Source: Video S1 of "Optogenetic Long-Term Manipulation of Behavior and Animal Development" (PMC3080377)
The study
The authors express slow variants of the light-gated cation channel channelrhodopsin-2 (ChR2) in muscles and neurons of living C. elegans and test how the animals respond to light.

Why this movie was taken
It belongs to the tests of the C128S variant in body wall muscle (myo-3 promoter, YFP-tagged; probably strain ZX838, not stated for the movie). Worms are grown with all-trans retinal, which the channel needs. Blue light (450–490 nm, 0.01 mW/mm²) is used to open the channel and yellow light (565–595 nm, 4.4 mW/mm²) to close it, in 1 s pulses; in the matching experiment each pulse is followed by 8 s of dark. After a title card, a single panel shows one worm, a young adult by the methods, on agar at 10× magnification. The background is red, probably from low red light used to avoid unwanted activation; no fluorescent marker is evident in the frame supplied. The caption gives 15 frames per second; many frames are repeats. No scale bar or clock is seen in the frames supplied.

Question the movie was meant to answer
Does the worm's body length, shape or movement change with the blue and yellow pulses, and if so when and for how long?

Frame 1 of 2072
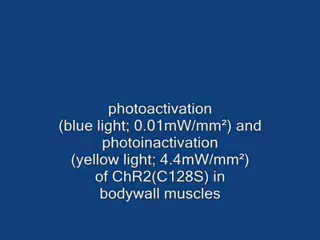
The system is the body wall muscle of C. elegans, 95 cells arranged in four strips along the body, which shorten against a pressurised fluid interior and an elastic cuticle. Normally, cholinergic motor neurons excite muscle on one side while GABA neurons relax the opposite side, and this alternation produces the crawling wave. If all the strips contract together, bending should give way to shortening and stiffening.

Here the muscle cells carry ChR2(C128S), a cation channel that depends on the retinal supplied in the food. Blue light isomerises the retinal and opens the channel; inflowing cations depolarise the muscle, which in turn should open its voltage-gated calcium channels and drive contraction. From other work, the C128S mutation greatly slows channel closing, so open channels accumulate even in dim light and current outlasts the pulse, while yellow light speeds closure. The card's intensities fit this: 0.01 mW/mm² to activate and 4.4 mW/mm² to inactivate. The test is whether a brief blue pulse leaves the muscle contracted in the dark, and whether yellow light releases it.

Only the title card is shown, with no animal in view, so the worm's resting length, posture and movement cannot yet be judged.

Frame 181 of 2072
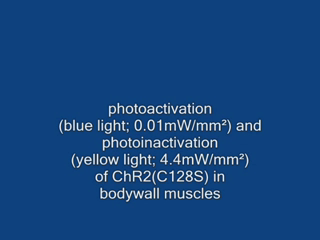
The worm's muscle has still not been observed: the title card stays up through this whole interval, about 6 s because most frames are repeats, and no animal or light pulse appears. The blue field belongs to the card, so it should not be read as the activating light, and nothing here tells us whether the ChR2(C128S) channels are open or closed.

The biology therefore stands where the first note left it. What the first views of the worm need to supply is a baseline before any blue pulse: its relaxed length and whether alternating dorsal and ventral contractions are still bending the body. Without that, a later shortening could not be separated from the ordinary posture changes of a crawling worm, or from contraction already caused by stray light, to which such a slowly closing channel is probably sensitive.

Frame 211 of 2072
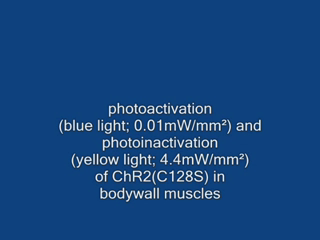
The worm's muscle remains unobserved: the title card is unchanged over this further 1 s or so, so there is still no evidence about body length, bending or channel state, and this stillness says nothing about whether the animal is paralysed or crawling.

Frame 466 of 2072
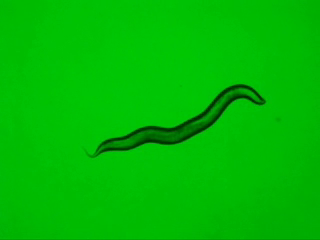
The channel-bearing muscle now gives its first response. Before the pulse the worm crawled forward: bends travelled from head to tail at a steady body length, so dorsal and ventral muscle were alternating normally, with no sign of paralysis from stray light. About 0.3 s after the blue-light label appears the animal starts to shorten. It has lost roughly 7% of its length when the label goes, 1 s after it came on, and about 10% by the end, with the tail drawn toward the head. The wave then almost freezes: trunk bends change at about a quarter of their crawling rate, and only the head bend relaxes slightly over the last 1.5 s.

ChR2(C128S) current is probably depolarising all four muscle strips at once, overriding the alternation set by the motor neurons, so opposing muscles pull together and shorten the body instead of passing bends along it. The small, tight bends in the rear half are probably leftover curvature held by this co-contraction. A spontaneous pause would not explain the shortening. The contraction persists with the label gone, as expected if channels stay open after the blue light ends. Release by yellow light is still untested.

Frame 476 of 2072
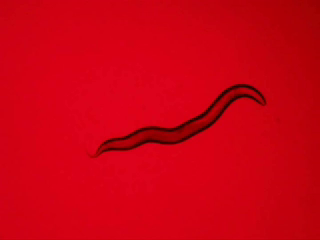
The worm's muscle stays contracted through this interval, with no sign yet of release. Its trunk and tail hold the same shortened length and bends, and no body wave passes. Only the nose tip moves, swinging from a slight counter-bend into line with the head curve within about 0.3 s. Head muscles receive their own innervation, so this small flexion probably reflects residual head motor activity against an otherwise sustained co-contraction.

The field's passage through darkness to red is a shadow edge sweeping across the view, so it looks like a filter change in preparation for yellow illumination and does not itself show that ChR2(C128S) has been closed. No yellow-pulse label is visible, and the unchanged length suggests that many channels are still open.

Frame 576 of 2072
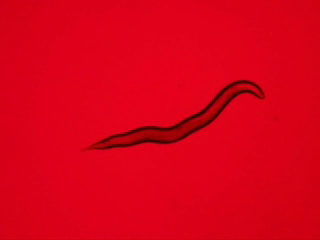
The worm's head is now bending actively, while its midbody still passes no wave. Over about 3.3 s the head curls more tightly, swings through a counter-bend, straightens, then returns to its original side, so opposing head muscles are alternating again. This is a much larger movement than the small flexion noted before, so the head is less tightly locked than the co-contraction reading implied.

The tail stays hooked through the first two-thirds, then straightens within about 1 s and extends slightly backward, flattening the rear bends. Some rear muscle has therefore probably been overridden by motor neurons or an attempt to back up; the midbody has barely moved, so crawling has not resumed.

The tail's extra reach comes from uncurling, because body length along the midline stays about 10% below its value before the pulse. No yellow-pulse label appears, so yellow-driven release cannot be claimed. In other recordings of this variant in body wall muscle, contraction relaxed with a time constant of about 180 s (PMC5794093), so spontaneous closure should be small over these few seconds.

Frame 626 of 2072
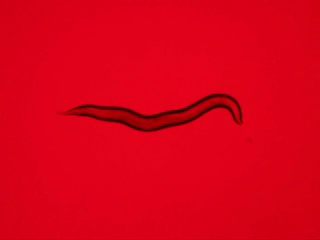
The worm's trunk remains arrested while the head muscles keep working. Over about 1.7 s, the midbody bends do not travel along the body, the tail stays straight, and body length shows no measurable recovery. The apparent swing of the whole animal is mostly a rotation of the plate, because the worm keeps its shape and turns together with a mark on the agar, so it is not locomotion.

The real movement is in the head, which curls more tightly toward the side it was already bent for roughly 1 s, then partly reopens. Head motor circuits can therefore still drive a bend, but it does not spread backward. Lingering ChR2(C128S) current probably still holds trunk muscle in co-contraction; a behavioural pause could also keep the wave from propagating, but would not explain the persistent shortening. The tail's earlier loosening has not led to crawling, which weakens the idea that it began a reversal. With no yellow-pulse label, closure by yellow light remains untested.

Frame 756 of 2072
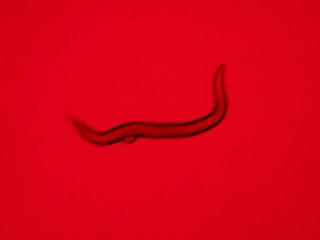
The worm's trunk muscle now lets go, and forward crawling restarts at the yellow pulse. The midbody still holds its shape while the head uncurls, but about 0.4 s after the yellow-light label appears the rear bends deepen. The body then lengthens by about 7% within roughly 1.5 s, recovering some 60% of the earlier shortening, and a bend centred on the vulva travels to the tail, which swings from ventral to dorsal.

The arrest had lasted about 8 s since the blue label went off, so this timing fits yellow light closing ChR2(C128S): the muscle repolarises and motor neurons regain control of dorsal–ventral alternation. It weakens the idea of a simple behavioural pause, though one trial cannot exclude coincident spontaneous recovery.

The worm also lays what appears to be an egg, which emerges from the vulva about 0.3 s into the label, while the body is still short, and is then left on the agar as the body slides past. The myo-3 promoter is also active in vulval muscle, so the channel may have contributed, through vulval opening or raised internal pressure; a normal laying event is equally possible.

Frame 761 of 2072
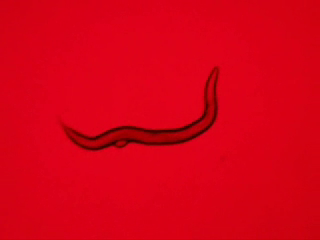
The worm's trunk muscle keeps the lengthened, more deeply bent form it took up after the yellow pulse. Over less than 0.2 s, body length shows no measurable change, so there is no sign of renewed ChR2(C128S)-driven contraction. Most of the apparent displacement is the plate moving, since the egg and the body bends shift together and the mark on the agar shifts in much the same direction.

Relative to the egg, only the nose tip moves clearly, by roughly 1% of body length, forward and slightly toward the ventral side. This is probably small head-muscle foraging or the start of the next bend.

The steady bends do not mean the trunk has locked again, because so short an interval would show little wave travel even in a crawling worm. Tail advance is too small to measure here, so this interval neither strengthens nor weakens the case that yellow light restored crawling.

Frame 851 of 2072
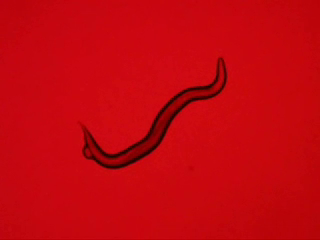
The worm's motor neurons are now driving complete body waves through the trunk muscle, so the restart after the yellow pulse was lasting release rather than one twitch. Over 3 s the head bends ventrally, then dorsally; the dorsal bend behind the head passes through the midbody to the rear, and the tail swings ventrally and back dorsally. The egg keeps its place relative to the agar mark while the body slides past it by roughly 17% of a body length, confirming forward crawling.

Body length stays steady, as expected if most ChR2(C128S) channels remain closed and the muscles alternate instead of contracting together. It is still about 4% below the length before the first blue pulse, so relaxation may be incomplete. Advance is modest for so full a wave, because the bends slip backward over the agar. Weak traction or incomplete muscle recovery could explain this. No pulse label appears, so re-shortening under a second blue pulse remains untested.

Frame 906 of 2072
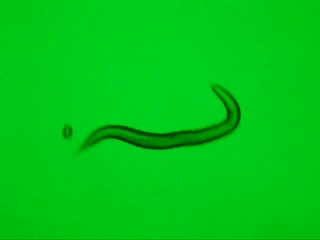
The worm's motor neurons carry the forward wave on through the rear trunk while the head holds one strong bend. Over about 1.8 s, partly hidden by a filter-change blackout, the midbody bends flatten, the tail clears the egg, and the head curls further toward the side it was already bent. The head bend then hardly moves and only the nose opens and closes its curl slightly. Behind it, a ventral bend deepens and travels from about two-thirds of the way back almost to the tail within the last 1 s, moving closer to the egg. The final swing of the whole body is mostly plate rotation, because worm and egg turn together.

The trunk is therefore not arrested: its bends change as fast as in the crawling just before, and body length apart from motion blur stays near its value after the yellow release. The advance past the egg is small, because much of this wave slips backward over the agar instead of pushing the body forward. Most ChR2(C128S) channels are probably still closed. The view has changed to green, but with the wave continuing there is no sign that this changed the channel.

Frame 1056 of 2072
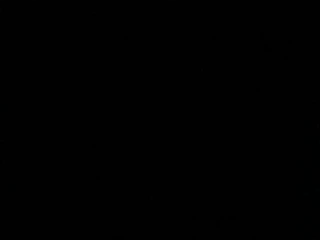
The trunk muscle shortens and locks again after a second blue pulse, repeating the first response. Until the label shows, the worm is still crawling: the rear ventral bend deepens as it nears the tail and the head begins a counter-bend.

About 0.3 s into the label the body starts to shorten. By the time it goes off, 1 s after it came on, the head has swung over to the opposite side and the rear has broken into shallow, close-set bends. The midbody bend then stays fixed relative to the egg for about 3 s, while the tail tip is drawn forward, away from the egg. The head only tightens its hook, and the body ends about 9% shorter.

With the middle fixed, a moving tail points to shortening rather than crawling. ChR2(C128S) current is probably driving opposing strips together, and it outlasts the label. The final blackout hides the worm, probably during a filter change, so release cannot be judged.

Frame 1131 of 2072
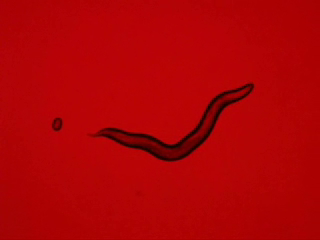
The worm's trunk muscle stays locked after the second blue pulse, while the head muscles regain alternating bends. Once the worm is visible again, its midbody and rear bends keep their positions relative to the egg for about 2 s. The tail tip no longer draws forward, so shortening has reached a plateau about 9% below the length before this pulse, with no measurable recovery.

The head opens its tight hook in stages: the nose tip flicks outward, partly returns, then swings to the opposite side within about 0.8 s, leaving the head much straighter. This bend does not spread backward. The same split between mobile head and arrested trunk followed the first pulse, making a chance pause less likely. Lingering ChR2(C128S) current is probably holding the trunk in co-contraction, while nerve-ring motor neurons still outcompete it in the head; weaker channel expression there could also contribute.

No yellow-pulse label appears, so the second release remains untested, and the brief blackout evidently did not free the trunk.

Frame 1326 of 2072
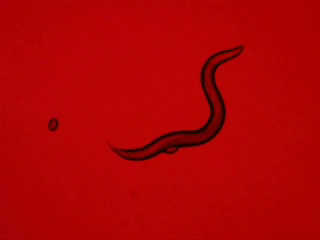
The worm's trunk muscle is released a second time at the yellow pulse, completing a repeat of the contract–hold–relax cycle. Until then the midbody stays locked while the head swings dorsally. About 0.3 s into the yellow-light label the body begins to lengthen and has gained some 8% within 1 s, as the tail straightens and reaches backward. Over the next 3 s the bends deepen, the dorsal bend near the vulva travels to the tail and the head counter-bends ventrally. Body length settles about 10% above the held value, equal to its length before this blue pulse, and the tail pulls away from the first egg in forward crawling. Two releases at two yellow pulses make coincident recovery less likely, favouring light-driven ChR2(C128S) closure, muscle repolarisation and restored alternation.

A second egg emerges from the vulva about 1.5 s before the label, with the trunk still locked, then lies against the body as the worm slides past. Expulsion during contraction is compatible with raised internal pressure or vulval muscle depolarisation, but it comes nearly 8 s after the blue pulse began and with the ventral side stretched around the vulva. In ordinary laying, vulval muscle also fires when the adjacent body wall is relatively relaxed (PMC5142809), so a normal event remains possible.

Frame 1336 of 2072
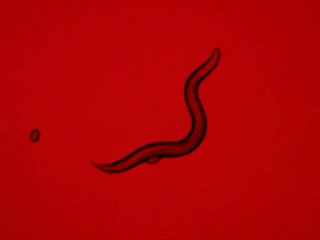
The worm's motor neurons keep alternating bends in the released muscle, so the second release is also lasting beyond its first wave. Over about 0.3 s the head opens its ventral bend and the nose swings dorsally by roughly 5% of body length, probably as head motor neurons shift drive from ventral to dorsal muscle. At the other end, the last dorsal bend slips slightly tailward and the tail tip swings ventrally as its curl opens, consistent with the preceding wave running off the tail.

Measured from the first egg, the midbody bends barely move, and forward advance is too small to measure reliably. Most of the apparent travel is plate movement: both eggs and the agar mark shift together, which also shows the second egg now rests on the agar. Body length shows no measurable change, so renewed ChR2(C128S)-driven shortening is not evident, and most channels are probably still closed.

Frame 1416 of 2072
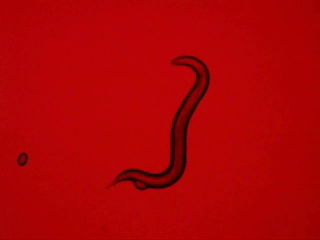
The worm's motor neurons are again passing a full wave through the trunk muscle, and the second release now shows as real forward crawling. Over about 2.7 s, the two eggs keep the same spacing while the body slides past the second one, and the tail advances by roughly 10–15% of body length. After a slow first 1 s, the midbody dorsal bend moves rearward, the ventral bend ahead of it follows and flattens, and the tail swings from dorsal to ventral. The bends also slip backward over the agar, as after the first release, so traction is still incomplete.

The head reaches forward, then hooks strongly toward the dorsal side within the last 0.5 s, probably as head motor neurons start the next bend. Body length shows no clear change and no pulse label appears, so this does not look like renewed co-contraction. Most ChR2(C128S) channels have probably stayed closed, as expected if the yellow pulse's effect lasts until the next activating pulse.

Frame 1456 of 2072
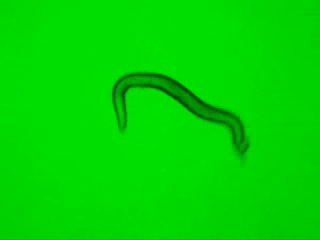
The worm's motor neurons keep sending the wave backward through the trunk muscle, so the released state continues through a second change to a green view. For about 0.9 s the head reaches forward, keeping its dorsal hook, then curls back in. Meanwhile the tail creeps up beside the second egg, gaining in all roughly 5–10% of body length, which shows slow forward crawling.

By the end, the dorsal bend extends from the head into the front trunk, and the opposite bend behind it has moved from about mid-body toward the rear third. The large swing of the whole animal is mostly plate rotation, since the tail and its neighbouring egg turn together.

Apart from motion blur, body length shows no clear change and no pulse label appears, so most ChR2(C128S) channels are probably still closed. Crawling persists in the green view as it did the first time, so this imaging condition does not by itself contract the muscle.

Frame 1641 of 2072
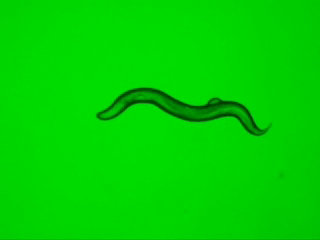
The worm's trunk muscle contracts under a third blue pulse and stays short, but the locked posture gives way to backward crawling. The body starts to shorten about 0.3 s into the blue-light label and is about 11% shorter some 1.7 s after its onset, as strong a contraction as the first, with the tail drawn headward. For roughly 3 s from that onset the midbody bends stay nearly fixed, consistent with renewed ChR2(C128S)-driven co-contraction. Over the next 2.5 s the tail bends ventrally, then dorsally, and extends backward; bends shift headward and the nose withdraws by roughly 8% of body length relative to the agar mark. The motor circuit for reversal has probably taken over.

Only about a fifth of the lost length has returned by the end, so the muscle is still contracted while this wave passes. Co-contraction and arrest are therefore separable: motor neurons can modulate muscle that remains depolarised. A weaker channel response is not evident, since the peak shortening matched the first; the worm was bent more deeply when the pulse came, which may have helped. The green view does not explain it, because the second hold stayed locked in the same view.

The egg ends beside the rear third, exaggerating the retreat: it also moves headward relative to the mark, probably carried by the slipping bends, so it is no longer a fixed reference.

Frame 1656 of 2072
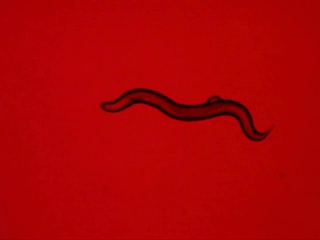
The worm's motor neurons keep driving the reversal through trunk muscle that is still contracted. Over 0.5 s, partly hidden by a filter-change blackout, the midbody bend shifts headward by roughly 4% of body length and the front bend by about half that. The rear bend deepens and the tail tip reaches very slightly backward. The nose withdraws by about 2% and swings toward the egg-bearing side, opening its bend, probably as the wave arrives at the head. The agar mark is almost stationary, so these are real movements, but the bends shift more than the body retreats, showing continued slip.

Body length shows no measurable change and remains about 9% below its value before the third pulse. ChR2(C128S) current is therefore probably still present, with reversal motor drive added on top of it. The length is the same on both sides of the change from green to red view, so that change neither closed nor opened many channels.

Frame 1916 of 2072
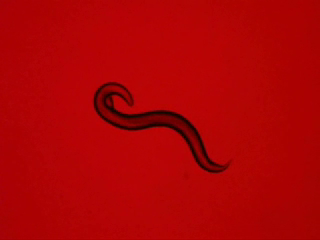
The worm reverses through still-contracted muscle, is then released by a third yellow pulse, and switches to a sharp turn. For the first 3 s or so new bends form at the tail and travel headward, but the front trunk flattens until it is almost straight, and body length stays about 9% below its value before the blue pulse. The yellow-light label then shows for about 1 s. The body lengthens by about 7% within that second, the head at once begins large ventral and dorsal swings, and the trunk wave deepens and speeds up. This is the third release at a yellow pulse, after a contraction of about 9 s, and best fits closure of ChR2(C128S) with repolarisation of the muscle.

The reversal itself continues for about 4 s more. The egg passes from just behind mid-body to about a quarter of the way back from the nose, a retreat of roughly a third of body length. In the last 1 s or so the wave turns round and the rear bend slips tailward. The head curls around the egg, probably ventrally because eggs leave by the vulva, until the nose points back along the body. This resembles an omega turn, which often follows long reversals in C. elegans (PMC6062986). Such a localised deep bend needs opposing muscles to work independently, as expected once the current is gone.

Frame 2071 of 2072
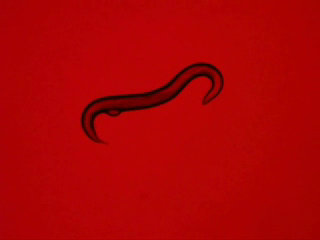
The worm's motor neurons complete the deep turn and convert the reversal into forward crawling. Over about 5 s the head uncurls and leads away, the dorsal bend at the rear runs off the tail, and the deep, probably ventral bend passes from the head to the tail region. The front body ends up heading roughly opposite to the worm's earlier course, which strengthens the omega-turn reading. The head then bends dorsally and again ventrally, starting new waves, while the body slides past the egg by roughly 50% of its length. The egg itself drifts slightly relative to the agar mark.

Such independent dorsal and ventral control, at a length close to that reached after the third yellow pulse, suggests that little ChR2(C128S) current remains. Across the movie, each of three blue pulses gave a shortening of about 9–11% that lasted until yellow light, and each yellow pulse was followed by lengthening within about 1–1.5 s. Trunk arrest was less constant: it held until yellow light twice, but the third time a reversal broke through while the body was still short. One worm without a retinal-free control cannot explain that difference or prove that the channel is required.

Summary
C. elegans crawls when motor neurons alternate contraction of dorsal and ventral body wall muscle. Blue light should open ChR2(C128S), depolarising all the muscle strips together, so the body shortens and the travelling wave stops. Yellow light should close the channel and return control to the motor neurons. About 30 file frames make 1 s, because each label for a 1 s pulse spans about 30 frames. After the title card, the worm crawled, then shortened by about 10% after a blue pulse at frame 377. Its trunk stayed arrested until a yellow pulse 9 s later (frame 653), when it lengthened by about 7% and crawled forward. A second blue pulse (frame 925) shortened and locked it again by about 9%; yellow light (frame 1201) restored that length and crawling. A third blue pulse (frame 1477) shortened it by about 11% at peak and 9% thereafter. This time the trunk was locked for only about 3 s; the worm then reversed while still short. A third yellow pulse (frame 1753) lengthened it by about 7%, the reversal ended in an apparent omega turn, and forward crawling followed. Channel opening and muscle voltage were inferred, not measured.

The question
Yes for this worm. Length, shape and movement all changed with the pulses. Shortening began about 0.3 s after each blue label appeared, was largely complete within 1.5–2 s, and lasted about 8 s after the label went, until yellow light. Each yellow pulse was followed by lengthening within about 1–1.5 s (frames 653–700, 1201–1233, 1753–1781). In other recordings, contraction by this variant relaxed with a time constant near 180 s (PMC5794093), so spontaneous closure would not explain three releases timed to yellow light. Recovery was complete after the second pulse but left the worm about 4% short of its starting length after the first. Arrest of the trunk wave was less reliable than shortening: it lasted until yellow light twice, but broke early in the third hold. The view alternated between green and red, yet length did not change with it. One worm without a retinal-free control cannot prove channel dependence.

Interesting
First, the head kept bending while the trunk was locked (frames 576, 1131). In the paper's companion movie with the channel in cholinergic motor neurons, the body shortened by about 15% and the head was as still as the trunk. So in muscle, head motor neurons may overcome a smaller current, or head muscle may express less channel. The observation is fairly certain, the cause is not; YFP mapping and calcium imaging in head and trunk muscle would separate these explanations.

Second, one egg emerged about 0.3 s into the first yellow pulse, before the body had lengthened, and another during the second hold, about 1.5 s before yellow light. Co-contraction may raise internal pressure, or myo-3-driven channel may excite vulval muscle. Both eggs left with the ventral side stretched around the vulva, which is close to the phase of normal laying (PMC5142809), so chance is possible. Confidence is low with two eggs; compare laying rates with and without retinal, and restrict expression to either vulval or body wall muscle.

Third, a reversal wave passed through the trunk in the third hold while the body stayed about 9% short. Shortening and arrest are therefore separable: strong reversal drive may modulate muscle that is still depolarised. The dissociation is fairly clear, its cause speculative. Repeat pulses during forward and backward crawling, recording muscle calcium and reversal interneurons such as AVA.

